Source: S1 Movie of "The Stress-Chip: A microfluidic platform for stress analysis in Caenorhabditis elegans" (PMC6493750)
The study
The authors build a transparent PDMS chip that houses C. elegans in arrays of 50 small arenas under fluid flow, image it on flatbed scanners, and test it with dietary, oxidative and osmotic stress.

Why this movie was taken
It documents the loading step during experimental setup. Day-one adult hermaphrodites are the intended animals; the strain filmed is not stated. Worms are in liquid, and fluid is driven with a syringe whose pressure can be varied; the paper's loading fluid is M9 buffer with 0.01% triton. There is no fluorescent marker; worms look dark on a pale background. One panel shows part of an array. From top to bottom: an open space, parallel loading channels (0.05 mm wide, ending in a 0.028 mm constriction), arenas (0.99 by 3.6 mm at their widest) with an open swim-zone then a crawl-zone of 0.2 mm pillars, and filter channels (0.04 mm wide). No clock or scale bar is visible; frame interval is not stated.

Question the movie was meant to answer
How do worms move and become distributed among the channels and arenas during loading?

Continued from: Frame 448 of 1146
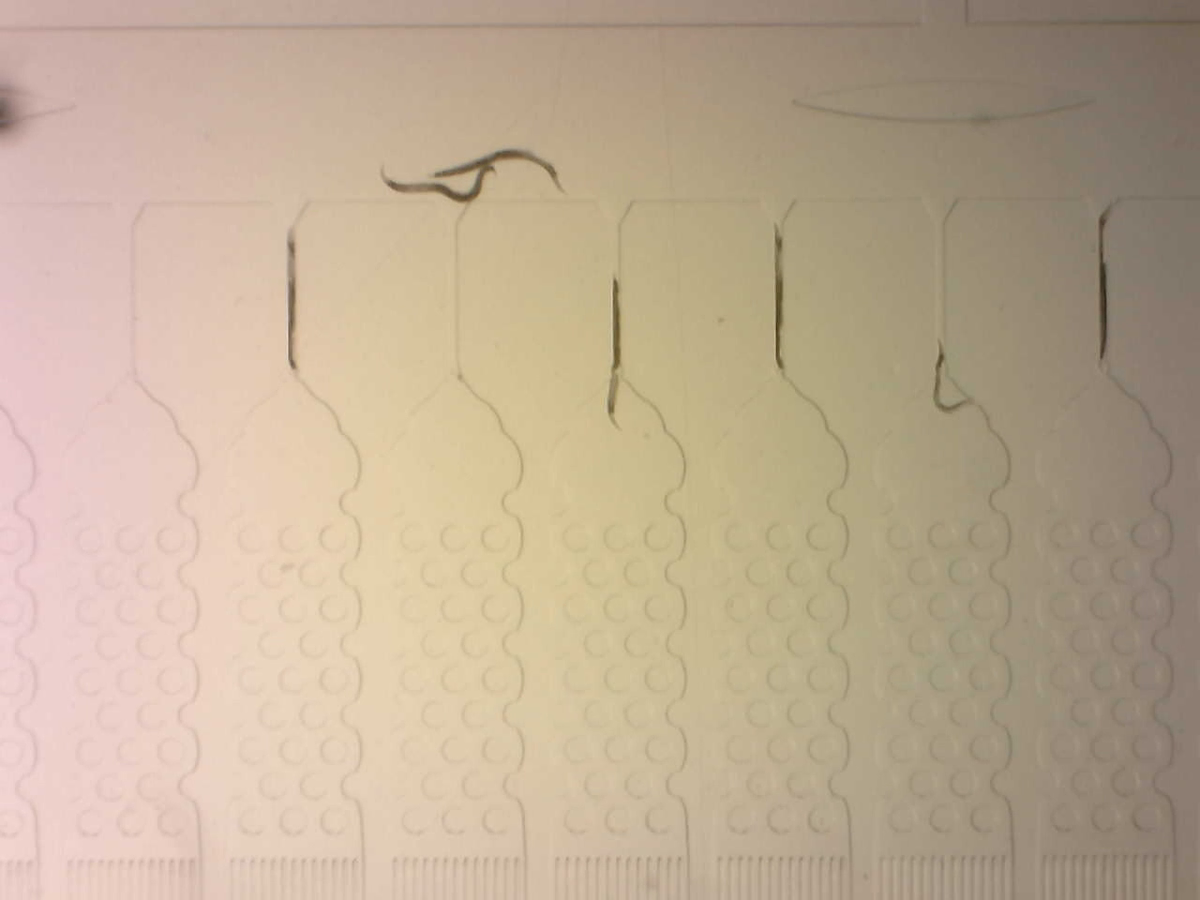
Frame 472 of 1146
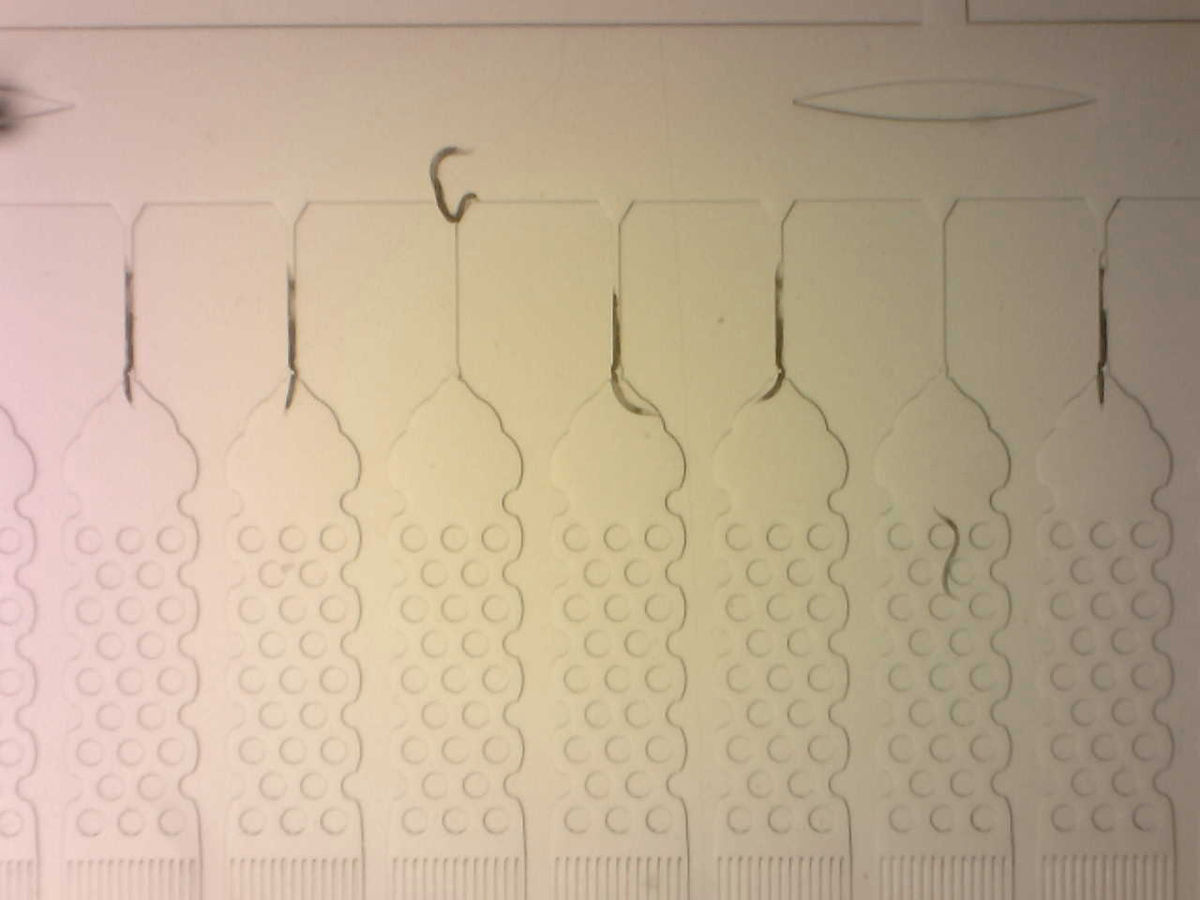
A fall and then a rise in pressure breaks the impasse at the constrictions, and loading delivers its first whole worm. The adults in the second, fifth and seventh channels first sit slightly drawn back, then all move forward together and push their leading tips into the swim-zone. As they advance, the chamber outlines sharpen and the open space upstream widens by about 10 µm, as expected if syringe pressure swells the soft PDMS. A shared driving force therefore acts on them, and the previous note's emphasis on girth or leading end for the second worm's halt now looks too strong.

The thin worm, threaded partway for a long time, is released abruptly from the sixth channel during this rise and carried to the start of the crawl-zone, where it changes from a hook to a sinuous bend among the pillars, so it probably still bends actively after the squeeze. The fourth worm gains only a little, but its free tip swings from side to side.

One of the tangled pair leaves the third mouth, and probably the same animal then shoots into the first channel and quickly reaches its constriction. Its partner remains folded, its mid-body wedged in the third mouth: stronger inflow holds a misaligned worm without loading it.

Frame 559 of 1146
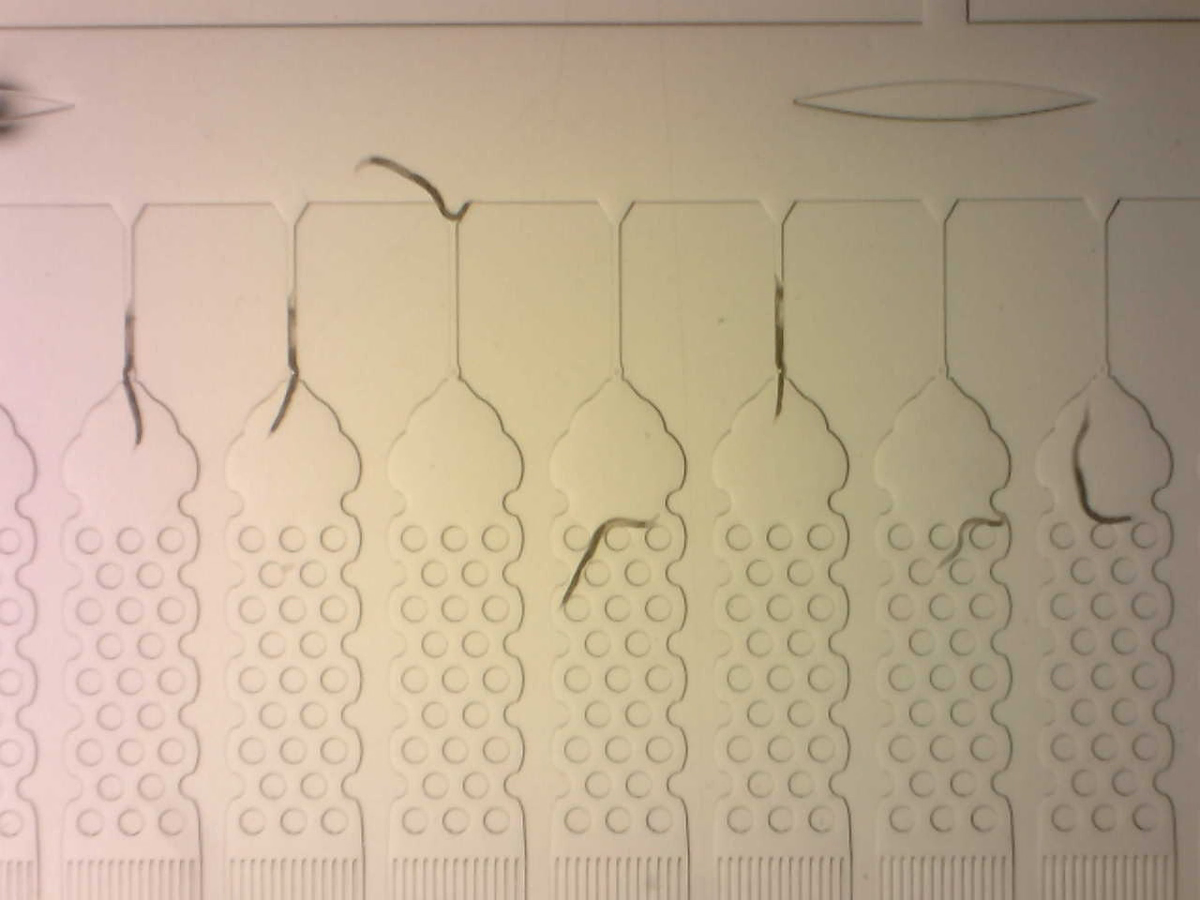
Loading delivers its first two adult-sized worms, and both pass the constriction in two phases: a slow squeeze, then sudden release. The fourth-channel worm feeds forward until roughly half its body lies in the swim-zone, then pops free. The seventh does the same later. The widest mid-body, probably filled with gonad and eggs in an adult, likely sets the resistance; once it clears, the tapering rear offers little and pressure expels it.

The first and second worms creep forward, and the fifth barely gains. With such staggered releases, individual girth or wall friction probably matters alongside shared pressure, so the previous note discounted girth too far.

The fourth worm changes from an S-bend to a sharp bend as it enters the crawl-zone, suggesting it still moves actively after squeezing. The thin worm re-bends and edges sideways near the first pillars rather than being swept toward the filter, so its own movement probably outweighs weak arena flow.

The third-mouth worm swings its longer free end, but its fold stays wedged.

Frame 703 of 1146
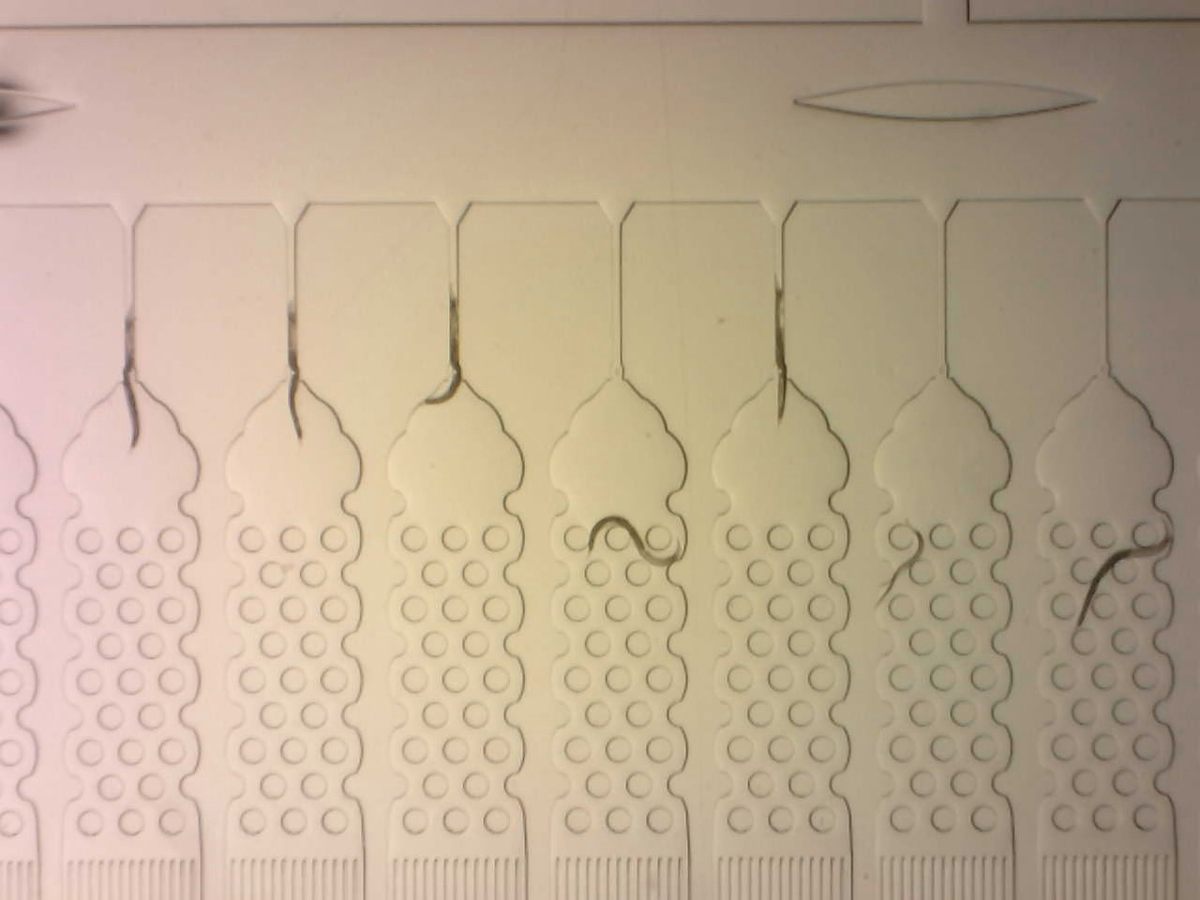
Loading resolves its last misaligned worm, leaving one animal per visible channel or arena and none in the open space in view. The third-mouth worm swings its long free end upright over the opening, drops back, and on the next lift its fold comes undone and the whole body slips rapidly into the channel. Its own bending probably freed an end that inflow then drew in, since nothing suggests that pressure rose at that moment. Earlier notes treated the wedged fold as holding without loading; it was a delay, not a dead end. At the constriction it slows, feeding its tip gradually into the swim-zone, where the tip curls sideways, and it moves faster at the end as the chamber outlines sharpen and pressure probably rises.

The first, second and fifth worms gain almost nothing, the first two held with about half their bodies through, probably at their widest girth. The second's tip swings from one side to the other, so muscle remains active under compression.

The seventh worm moves into the crawl-zone. It, the fourth and the thin worm keep re-bending near the first pillars, and the thin one briefly moves back toward the swim-zone, so arena flow is probably too weak to sweep them to the filter.

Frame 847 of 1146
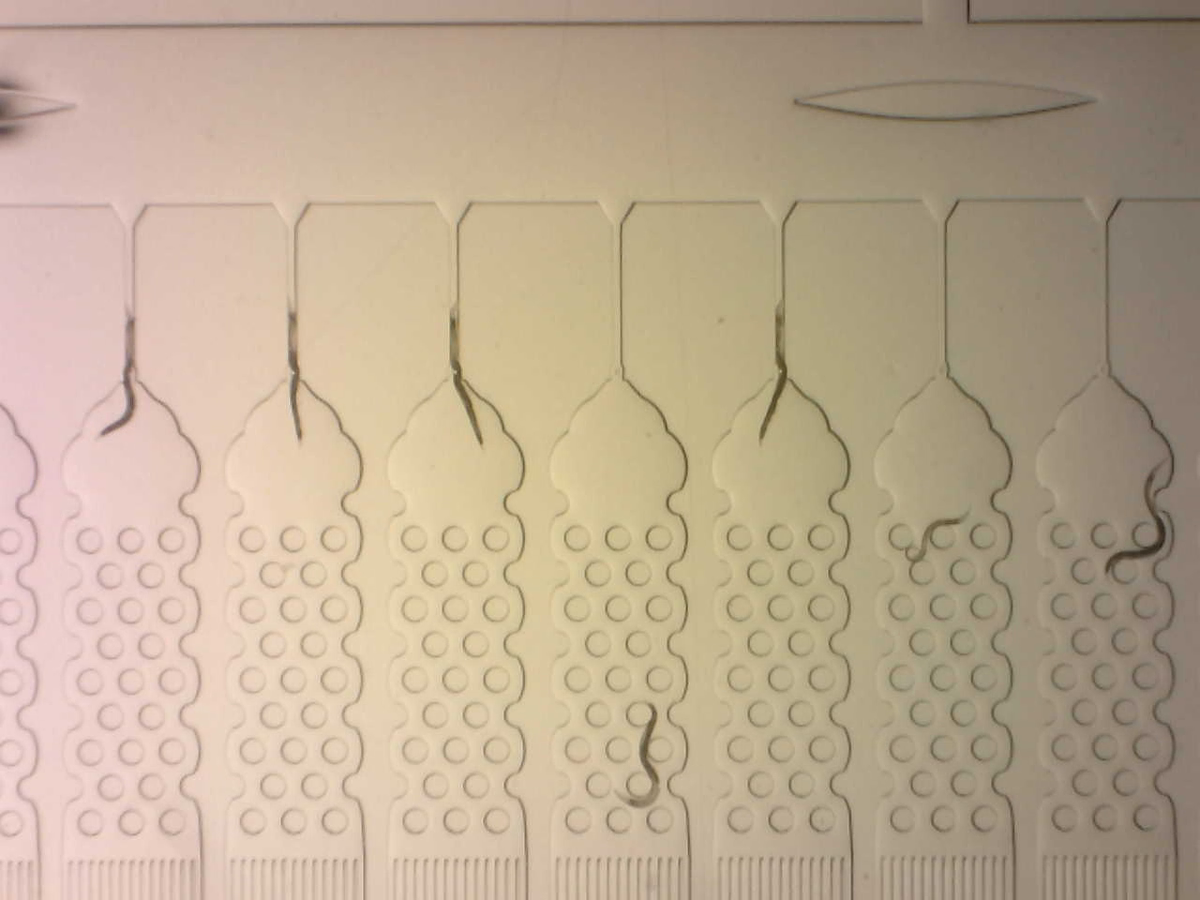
Once an early gain at the constrictions ends, distribution depends mostly on the free worms' own locomotion. The fourth-arena worm leaves the first pillars and threads down the crawl-zone in a sinuous posture, fast at first, then slowing and lingering near the filter, where its lower end still curls. Flow could assist that descent, but the seventh worm works the opposite way, extending one end along the scalloped wall into the swim-zone, while the thin worm only re-bends near the first pillars. Such opposing paths through open channels favour active movement over weak arena flow. Pillars and walls probably give body bends something to push against.

The third and fifth worms each feed roughly 0.1-0.15 mm further through, nearly all of it early, just after the upstream space widens and the outlines strengthen; both then stop, and the first and second hardly advance. A step in pressure probably moved those two until their girth held them again. The first, second and third swing their free ends, while the fifth shifts its lean once and then stays quiet. Muscle ahead of the squeeze still works, but bending sideways probably gives little forward thrust. Without a stronger pressure pulse, the gripped mid-body likely stays put. No further worm is released.

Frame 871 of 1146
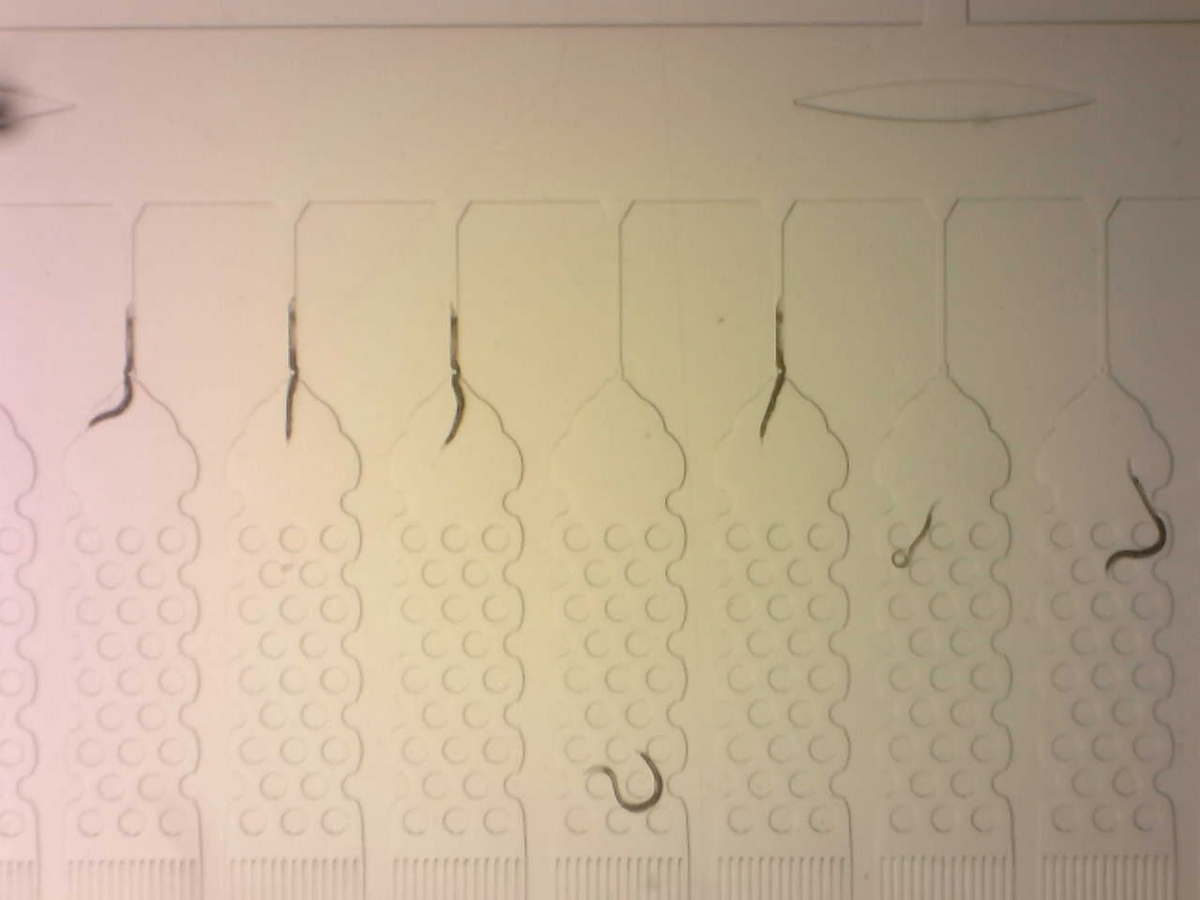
Driving pressure drops briefly, and the gripped worms ease back instead of moving on. Late in the interval the chamber outlines fade and the upstream space narrows by about 20 µm, while all four animals held at the constrictions slip back together by roughly 15 µm. So small a recoil shows how firmly the narrowing grips the mid-body. The first and third worms meanwhile swing their free ends without gaining length, supporting the view that sideways bending gives little thrust.

The fourth worm lingers with its lower end curled round a pillar near the filter, then abruptly bends into a U: that end advances round and points back up the arena as the other is drawn down behind it. This looks like an active turn, with the body using pillars as footholds, but it begins as pressure falls, so slackening flow may have freed the worm to turn or nudged it.

The seventh worm lifts its upper end off the scalloped wall into the swim-zone while its lower end stays among the first pillars. The thin worm straightens its upper half but keeps the other end in a tight curl.

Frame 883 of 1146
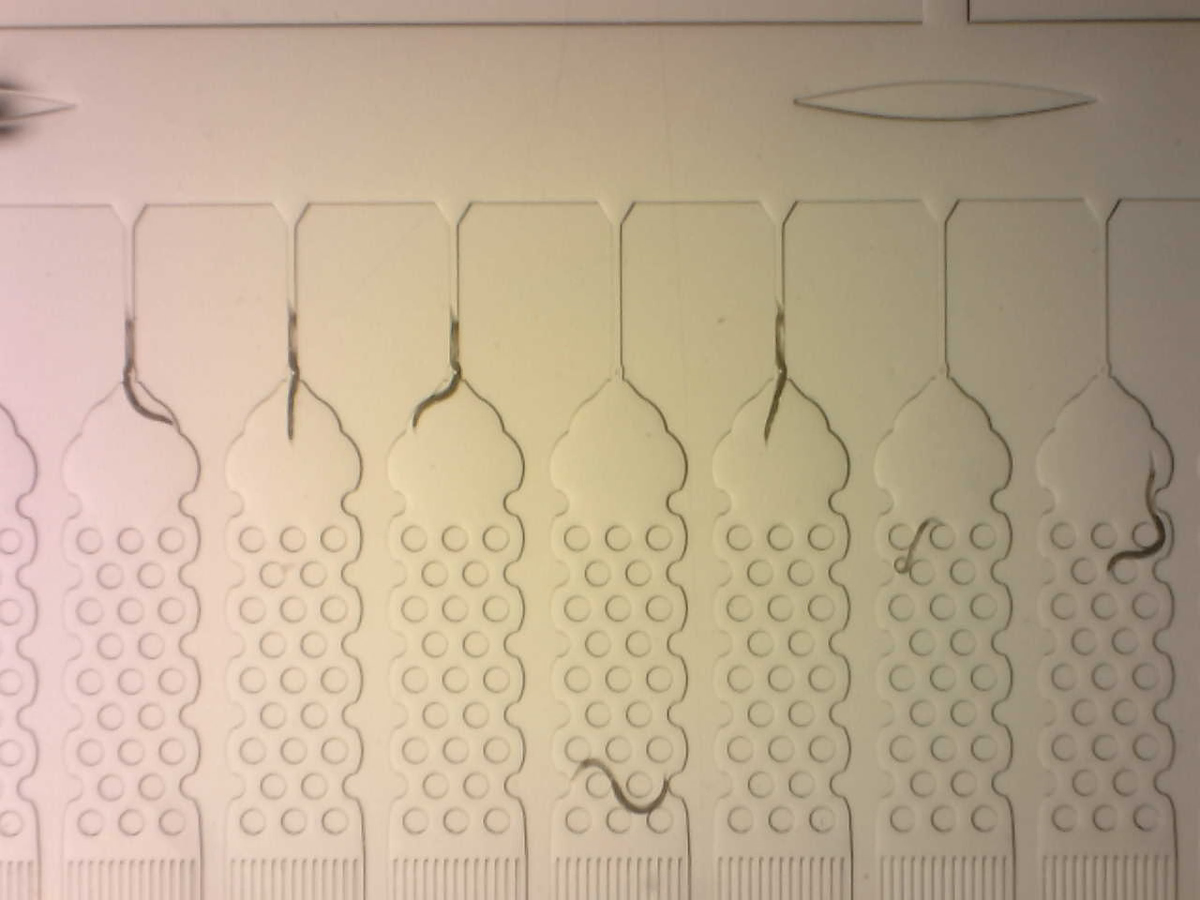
Pressure returns and the gripped worms regain the ground just lost, but no animal is released, so the constriction still decides who stays waiting. The four trailing ends move forward together by roughly 20-30 µm as the chamber outlines sharpen and the upstream space widens again, back to about where they were before the drop. The first worm's free half slowly straightens from one side, then flips quickly to the opposite wall, while the third's sweeps the other way and then curves its tip downward. These opposite, differently timed swings point to each animal's own muscles rather than a shared jet of fluid, even though the shared pressure moves their trailing ends in step.

Near the filter, the fourth worm's U opens into a sinuous bend as its raised end drops, so the turn described earlier has not yet become travel back up the arena. The thin and seventh worms re-bend their upper halves while their lower parts stay among the pillars, which probably serve as anchors.

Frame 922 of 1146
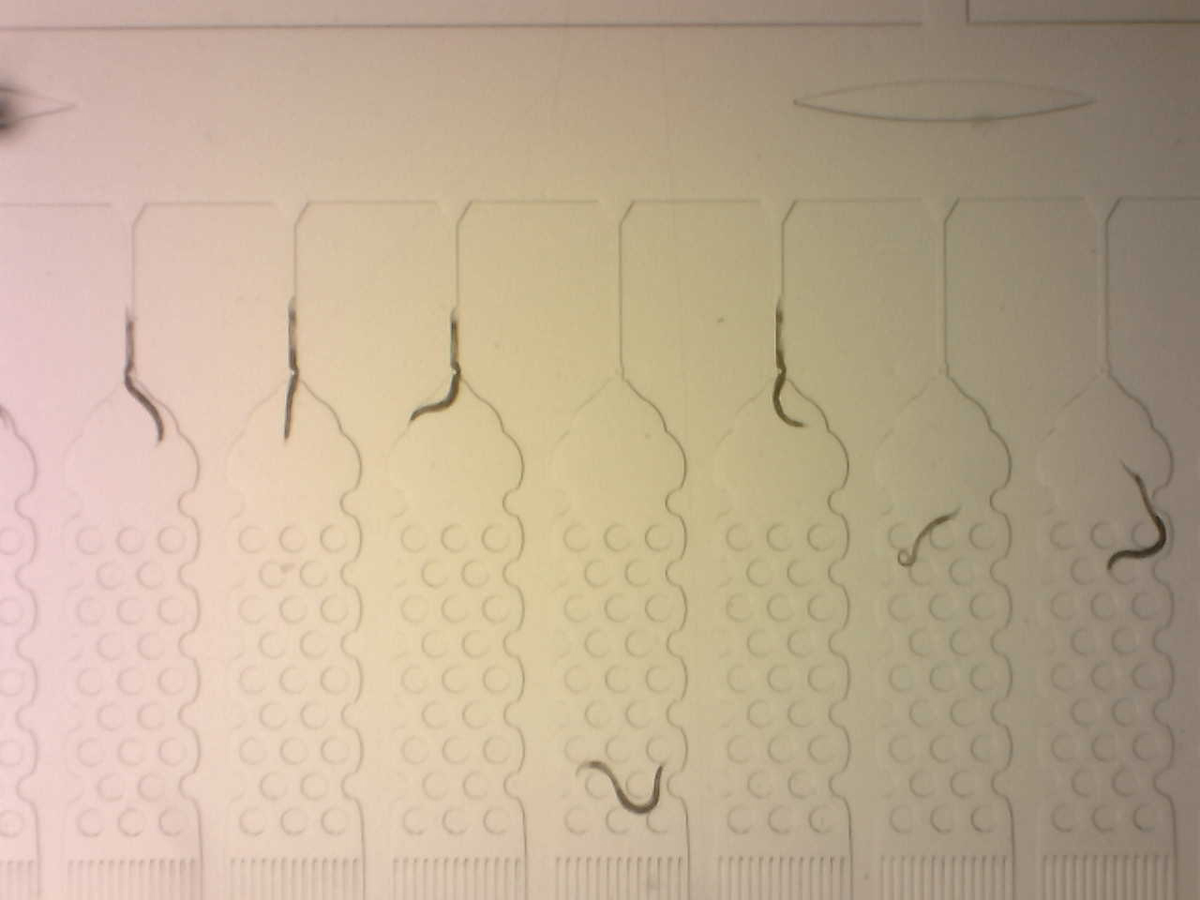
The gripped worms' bending rhythm continues without producing passage, while pressure falls again. The first worm's free half sweeps across its arena and back, while the third's does the same in nearly opposite phase, and neither trailing end clearly advances. A full reversal and return in each fits alternating dorsal and ventral muscle contraction far better than passive flutter in a shared flow. In other work, B-type motor neurons sense body curvature and bend the region behind in the same direction, so holding the mid-body sets the curvature of the posterior, although posterior circuits can also generate a rhythm of their own when the front is paralysed (PMC5780042). Either end could therefore keep beating here, whichever leads. The second worm only flicks its tip. The fifth stays nearly straight, then curls only once the chamber outlines fade, so slackening flow may have let it bend.

As the outlines fade, the upstream space narrows and the four trailing ends slip back slightly together, so pressure is falling; the earlier rise was real but not enough to release anyone.

Near the filter, the fourth worm flattens, shifts sideways, then re-bends almost where it began. The thin and seventh worms fold and re-extend their upper halves while their lower parts stay among the pillars. This is vigorous movement without net travel.

